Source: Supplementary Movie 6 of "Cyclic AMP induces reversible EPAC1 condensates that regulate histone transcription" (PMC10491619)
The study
The authors express EPAC1 tagged with YFP in HEK293 cells, which lack their own EPAC1, raise cyclic AMP with drugs, and examine where the protein goes in the cell and nucleus and how it behaves there.

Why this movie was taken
It is a representative FRAP (fluorescence recovery after photobleaching) experiment, one of several tests of the physical nature of nuclear EPAC1-YFP spots. Green is EPAC1-YFP. The cells were pre-treated with forskolin plus IBMX (label FSK-IBMX), which raise cyclic AMP, before filming. One nuclear spot was bleached with a 488 nm laser at full power (4 cycles); the white arrow marks it. Single-panel live confocal view. The methods give 200-300 ms between FRAP images, but whether the movie keeps every image is not stated; no clock or scale bar is visible in the frames supplied.

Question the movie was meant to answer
What happens over time to the fluorescence of a single nuclear EPAC1-YFP spot after it is targeted by the bleaching laser?

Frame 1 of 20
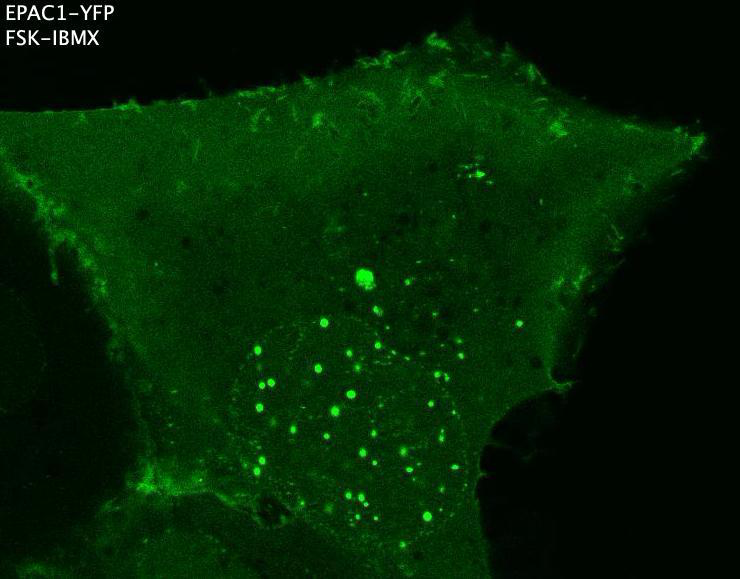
EPAC1 in this HEK293 cell is spread between plasma membrane, cytoplasm and nucleus, with much of the nuclear protein concentrated in discrete, rounded bodies. EPAC1 is a cyclic AMP-activated exchange factor for the small GTPases Rap1 and Rap2. From other work, cyclic AMP opens the autoinhibited protein and promotes its binding to the plasma membrane, while a separate pool docks at nuclear pores through RanBP2. Forskolin drives adenylyl cyclase and IBMX blocks phosphodiesterases, so cyclic AMP should already be high here.

The distribution fits that state: EPAC1-YFP is enriched along the cell edge and surface folds, faintly dots the nuclear rim, and fills dozens of nuclear spots of varied size that stand out against a dim nucleoplasm. A larger body and some small puncta lie outside the nucleus. Without an untreated view, this frame cannot show that the drugs caused the spots.

Round shape suggests liquid-like condensates, but solid aggregates can also look round. Bleaching one spot will test this: if its EPAC1 exchanges with the surrounding nucleoplasm, unbleached molecules will refill it; if the protein is locked in place, it will stay dark. No nuclear spot appears bleached yet and no arrow is visible, so this is probably the pre-bleach baseline.

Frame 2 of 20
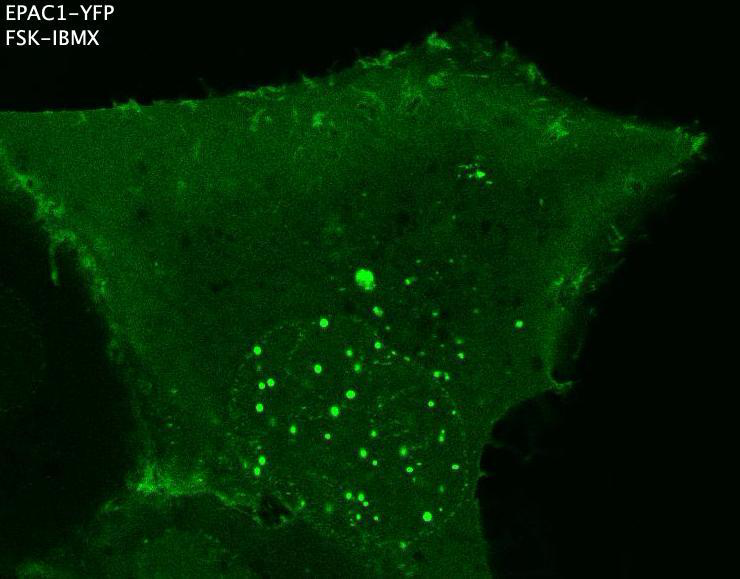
EPAC1 keeps the same distribution over this interval: the nuclear spots hold their number, rounded shape and positions relative to one another, and the plasma membrane and nuclear-rim pools are unchanged. No spot has lost its signal and no arrow has appeared, so this is probably still baseline, and the small differences in spot brightness are no larger than frame-to-frame noise.

This steadiness is useful for the test, because a sudden loss from one spot could then be assigned to the laser rather than to drift or dissolution. It does not mean the molecules are still. A spot can look constant while EPAC1 enters and leaves at equal rates, and a rigid aggregate would look identical; only bleaching separates the two. The spots' fixed spacing is also uninformative about their fluidity, since surrounding chromatin probably restrains even liquid bodies over so short a time.

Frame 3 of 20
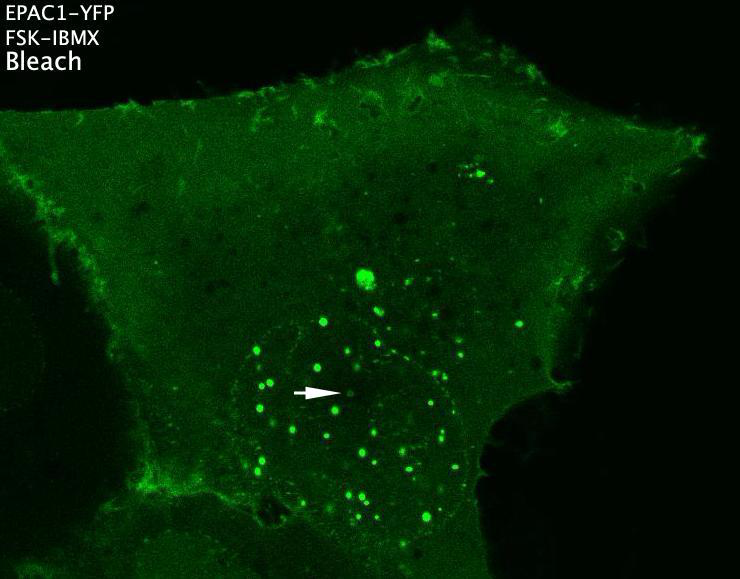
The laser has destroyed most of the YFP fluorescence in the arrowed spot, which keeps only about a fifth of its signal at the same site. The EPAC1 itself is probably still there but no longer visible, so this marks the spot's resident molecules rather than dissolving the body.

The loss also reaches the nuclear pool. Nucleoplasmic EPAC1 falls to less than half beside the target and to about 84% near the far side of the nucleus, averaging about three quarters of its earlier level, while the cytoplasm outside the envelope loses only 2-3%. This graded loss, bounded by the nuclear envelope, is what mobile nuclear EPAC1 would produce by diffusing through the beam during the bleach cycles while exchange with the cytoplasm stays slow. The fluorescent supply for refilling is therefore already reduced.

The larger neighbour stays bright and round but loses roughly a fifth, and a dim spot above the target loses about 40%. Distant bodies are nearly unchanged on average. Partial bleaching of bodies close to the beam is the likeliest cause, with a small focus change possible for the dim one. One post-bleach frame does not yet establish recovery.

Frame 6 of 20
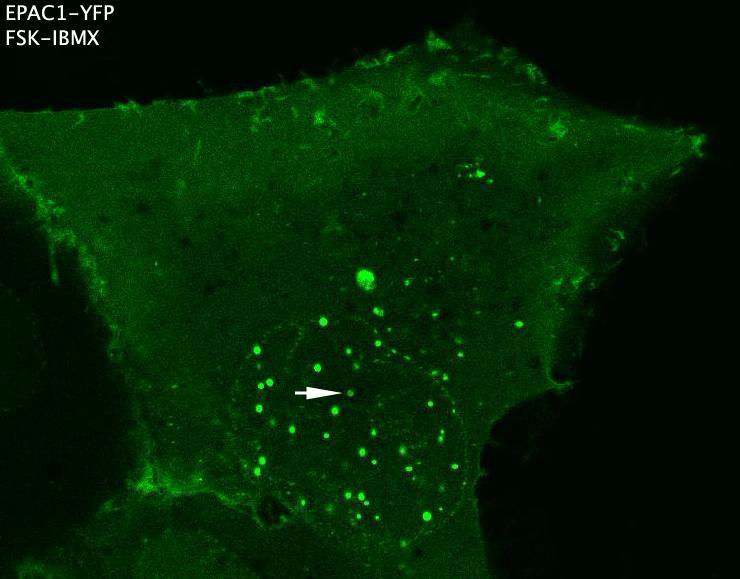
The bleached spot is regaining fluorescent EPAC1, most simply because unbleached molecules from the nucleoplasm are entering it and bleached ones are leaving. The arrowed body rises step by step from about a fifth to about two fifths of its starting signal, at the same site, and is still clearly dimmer than its large neighbour. The laser darkened nearly the whole body, so mixing inside it could not supply this gain. At least some of its EPAC1 is therefore mobile, which argues against a fully locked aggregate.

The nucleoplasm beside the target brightens too, from a little under half to somewhat over half of its earlier level, while the nucleus as a whole gains nothing. Soluble EPAC1 is evidently spreading back from more distant nucleoplasm, so the body refills from a supply that is itself being replenished locally.

The body's rim and centre are about equally bright, as in unbleached bodies, so its interior reveals no direction of entry. Nearby spots do not brighten together, and the dim one above stays dim, so refocusing is an unlikely cause. Fluorescent proteins can also recover from a reversible dark state within seconds (PMC4169462), which could contribute. How complete the exchange will be is still open.

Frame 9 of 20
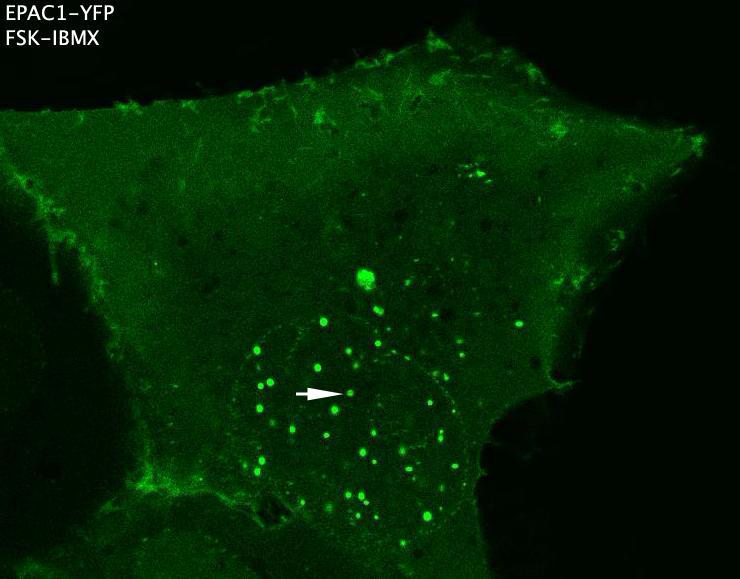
EPAC1 keeps exchanging into the bleached spot: the arrowed body has risen from about two fifths to a little over half of its starting signal. Signal increases at its centre and edge together, so the newcomers are not merely coating the surface. The body is too small, however, to show whether they mix inward through a fluid or bind throughout an open scaffold.

The spot has regained fluorescence without clearly growing, and no neighbour has merged with it. This favours one-for-one replacement of bleached by unbleached molecules over fusion or fresh deposition on a fixed core. Nearby spots show no matching loss, so the supply is probably the dilute nucleoplasmic pool, with any contribution from other spots too small to see. That pool is itself still depleted around the target, which must slow or limit the refilling.

Recovery is gradual and still incomplete. Transient binding inside the body would slow EPAC1's turnover relative to free diffusion, but the slowly refilling nucleoplasm nearby probably contributes to the pace as well. No plateau is evident yet, so the immobile fraction cannot be judged.

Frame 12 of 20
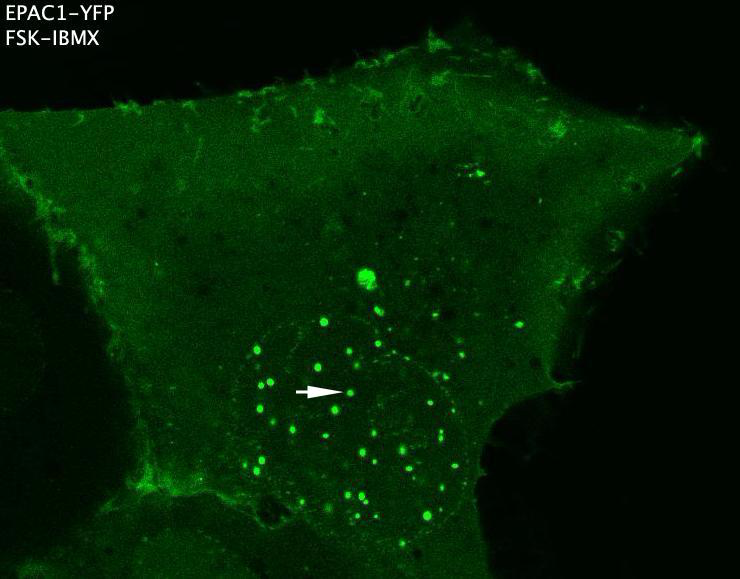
EPAC1 continues to refill the bleached body, which climbs from a little over half to about two thirds of its starting signal. Its fluorescent molecules are distributed through it much as in an unbleached spot, with no dark core. A rigid core that only gained a fresh coat should have kept a dark middle, although the spot's small size limits this inference.

The gain is about 11 points, against about 20 over the first three frames after the one that showed the bleach. Such slowing is expected as exchange approaches a balance and fewer bleached molecules remain to be replaced. The fluorescent EPAC1 remaining in the nucleoplasm sets that balance: it averages about 77% of its earlier level, and less beside the target. The body therefore need not return to its original brightness even if all of its EPAC1 exchanges.

Two dim spots nearby also brighten slightly, so a small focus change may add to this late gain; it cannot readily explain the larger, sustained recovery since bleaching.

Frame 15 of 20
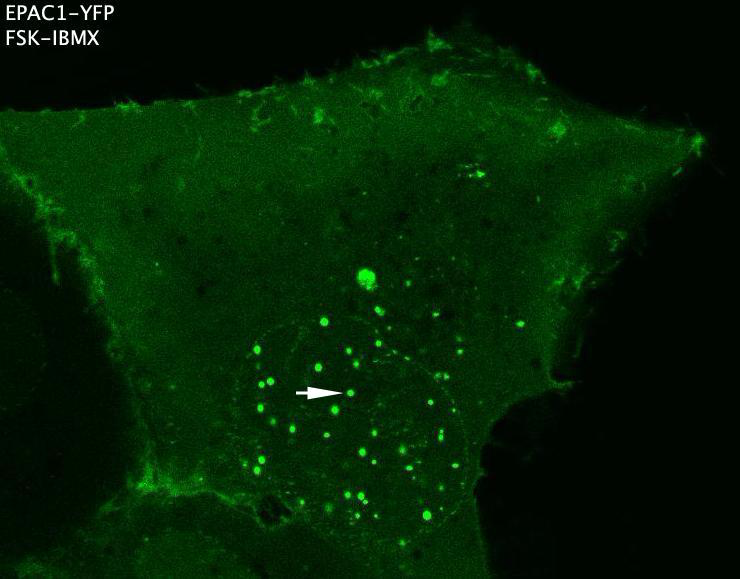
EPAC1 exchange in the bleached body is probably nearing balance. The arrowed spot gains only a few points, to about 70% of its starting signal, and most of its recovery came earlier. A slowing gain is expected as labelled molecules entering become matched by labelled molecules leaving, so turnover can continue with little net change.

The remaining deficit need not be a locked fraction of EPAC1. The laser used up nearly a quarter of the nucleoplasm's fluorescence, and that loss has not been refilled from the cytoplasm. The body is now dimmed to nearly the same degree as the nucleoplasm that supplies it, which is what near-complete exchange with a depleted pool would give.

Untouched spots limit how finely this can be read. The dim one above the target brightens and sharpens while one below it fades, and these changes rival the target's own. Small shifts in depth probably contribute, although the upper spot lost signal at the bleach and may be partly refilling too. The sustained refilling shows that much of the EPAC1 is mobile, but not by itself that the body is liquid.

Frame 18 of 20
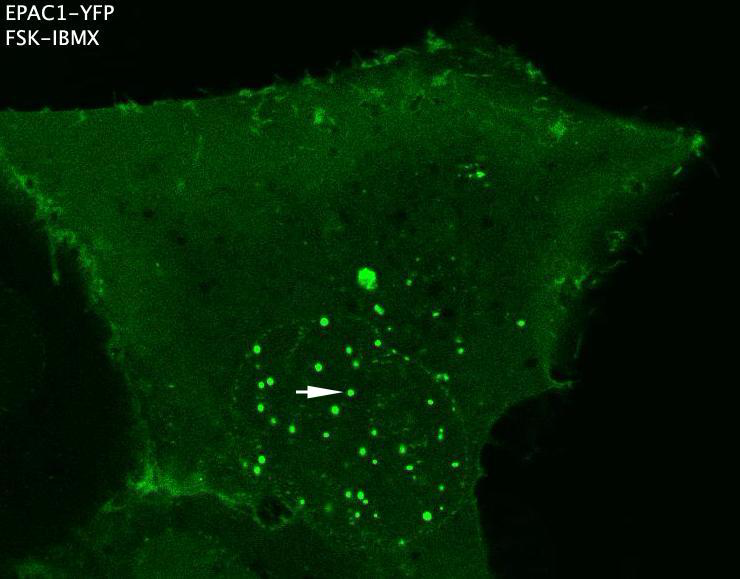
EPAC1 exchange in the bleached body now looks close to steady state. The arrowed spot holds at just over 70% of its starting signal, with at most a marginal gain that is no larger than the flicker of untouched spots nearby. It keeps its rounded shape. It looks somewhat narrower than before the bleach, but so does its large neighbour, so this is not evidence that the target shrank.

This levelling off adds to the case for turnover. Net deposition of new EPAC1 would probably have kept enlarging or brightening the body, whereas exchange slows as the labelled fraction inside approaches that of the surrounding pool. EPAC1 can therefore still be entering and leaving although little changes visibly.

Most of the body's EPAC1 thus appears mobile, because the body sits close to the level that the depleted nucleoplasm could support. A small, slowly exchanging fraction cannot be excluded: the brightest pixels were clipped before the bleach, so the true recovery is probably somewhat lower than it looks. Half of the gain came within about four frames, but a turnover time cannot be assigned because the interval between movie frames is uncertain.

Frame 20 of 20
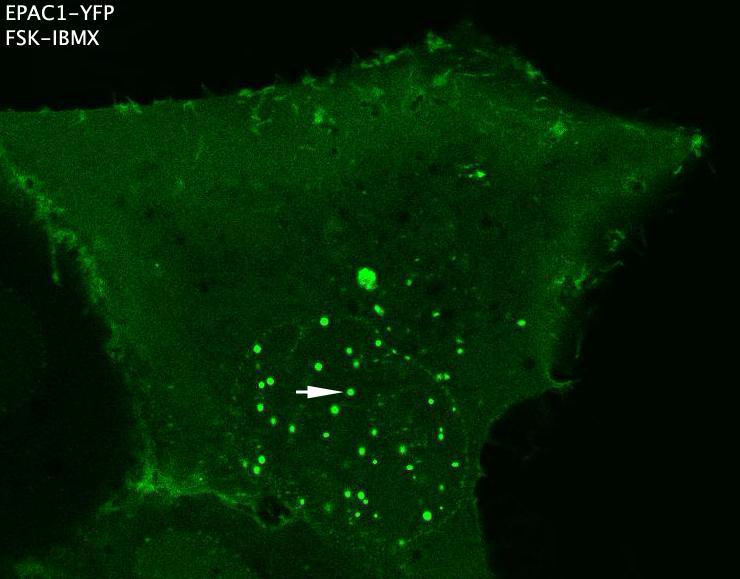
EPAC1 in the bleached body remains near exchange balance. The arrowed spot keeps its regained fluorescence, round shape and place, with no gain beyond the fluctuation of untouched spots. It stays dimmer than its large neighbour and than its own starting state.

Over the whole movie, the spot fell to about a fifth of its signal, then climbed to roughly 65-75%, quickly at first and more slowly later, without visible fusion or growth. The nucleoplasm lost fluorescence at the bleach and has stayed near 77% while evening out across the nucleus, so much of the spot's remaining deficit probably reflects bleached molecules shared through that pool. The simplest explanation is that EPAC1 molecules bind and leave the body continually while the body itself persists. Such turnover fits a liquid-like condensate, but in other systems whole-spot recovery does not separate liquids from molecules binding to clustered sites, whereas half-bleach tests do (PMC9758202).

For the cell, the bodies are probably an accessible EPAC1 store rather than a dead end, although this movie does not test their signalling or their dependence on cyclic AMP.

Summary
EPAC1, a cyclic AMP-activated exchange factor for Rap, occupies the plasma membrane, cytoplasm, nuclear rim and many round nuclear bodies in this drug-treated HEK293 cell. The bodies are steady in frames 1-2. By frame 3 the laser has cut one body to about a fifth of its YFP signal, marking the resident molecules without evidence that the body dissolved. The nucleoplasm also falls to about 76% on average, most deeply beside the target, while the cytoplasm barely changes: mobile nuclear EPAC1 probably diffused through the beam. Bodies close to the target lose some signal; distant ones change little on average. Fluorescent EPAC1 then returns to the body, reaching about 39% by frame 6, 55% by frame 9, 66% by frame 12 and 71% by frame 15. From frames 15 to 20 any gain is near the flicker of untouched spots. The body keeps its place and round shape, with no visible fusion. The simplest reading is that unbleached molecules enter from the nucleoplasm as bleached ones leave, and net change slows as the two approach balance. Real times cannot be given: there is no clock, and the methods' 200-300 ms interval may not apply to movie frames.

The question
The targeted spot loses about four fifths of its fluorescence, then recovers to roughly 65-75% of its starting signal, half of the gain coming within about four frames. Frames 1 and 3 show the loss; frames 3, 6, 9, 12 and 15 show the recovery; frames 15-20 show it levelling off. The direction is clear. The amount is approximate, because pre-bleach bodies are clipped at the brightest display level and focus varies, and the rate in seconds is unknown. The final level lies near that of the depleted nucleoplasm (about 77% overall, two thirds beside the target), so no large immobile fraction is needed. Much of the EPAC1 therefore appears mobile, arguing against a fully locked aggregate. Recovery alone does not prove a liquid: molecules binding to clustered sites can recover similarly (PMC9758202).

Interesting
1. Bleaching one body drains the nucleoplasm across the nucleus, with a sharp limit at the envelope. Afterwards the region beside the target brightens and the far side dims slightly, while the average stays near 77%. Confidence is high that the loss is nuclear and lasting; diffusion of a mobile pool with slow exchange across the envelope is the likely cause. Distant bodies fall only about 6% (median), less than the nucleoplasm, so it is unclear whether all bodies turn over alike; clipping may hide some loss. Repeatedly bleach the nucleoplasm, with unclipped imaging, to see whether bodies lose signal.

2. Close nuclear bodies, including one nearby pair, remain separate throughout. In the same study's Movie 5, pairs of bodies in another drug-treated cell merge, so the bodies can coalesce. Chromatin may hold these apart, as modelling proposes for nucleoli (PMC8613291), or the movie may be too short. That they stay apart is clear; the cause is a guess. Film longer, label chromatin, or push bodies together with optogenetic tools.

3. A large, slightly lobed EPAC1 body lies just outside the nucleus. Similar bodies in other cells of the study are present before the drugs (Movie 5) and persist in hexanediol while nuclear bodies dissolve (Movie 4), so this one is probably a different structure, such as an overexpression aggregate or an organelle-associated pool. Its presence is clear, its identity unknown. Bleach it for comparison, stain organelle and aggresome markers, and examine low-expressing cells.

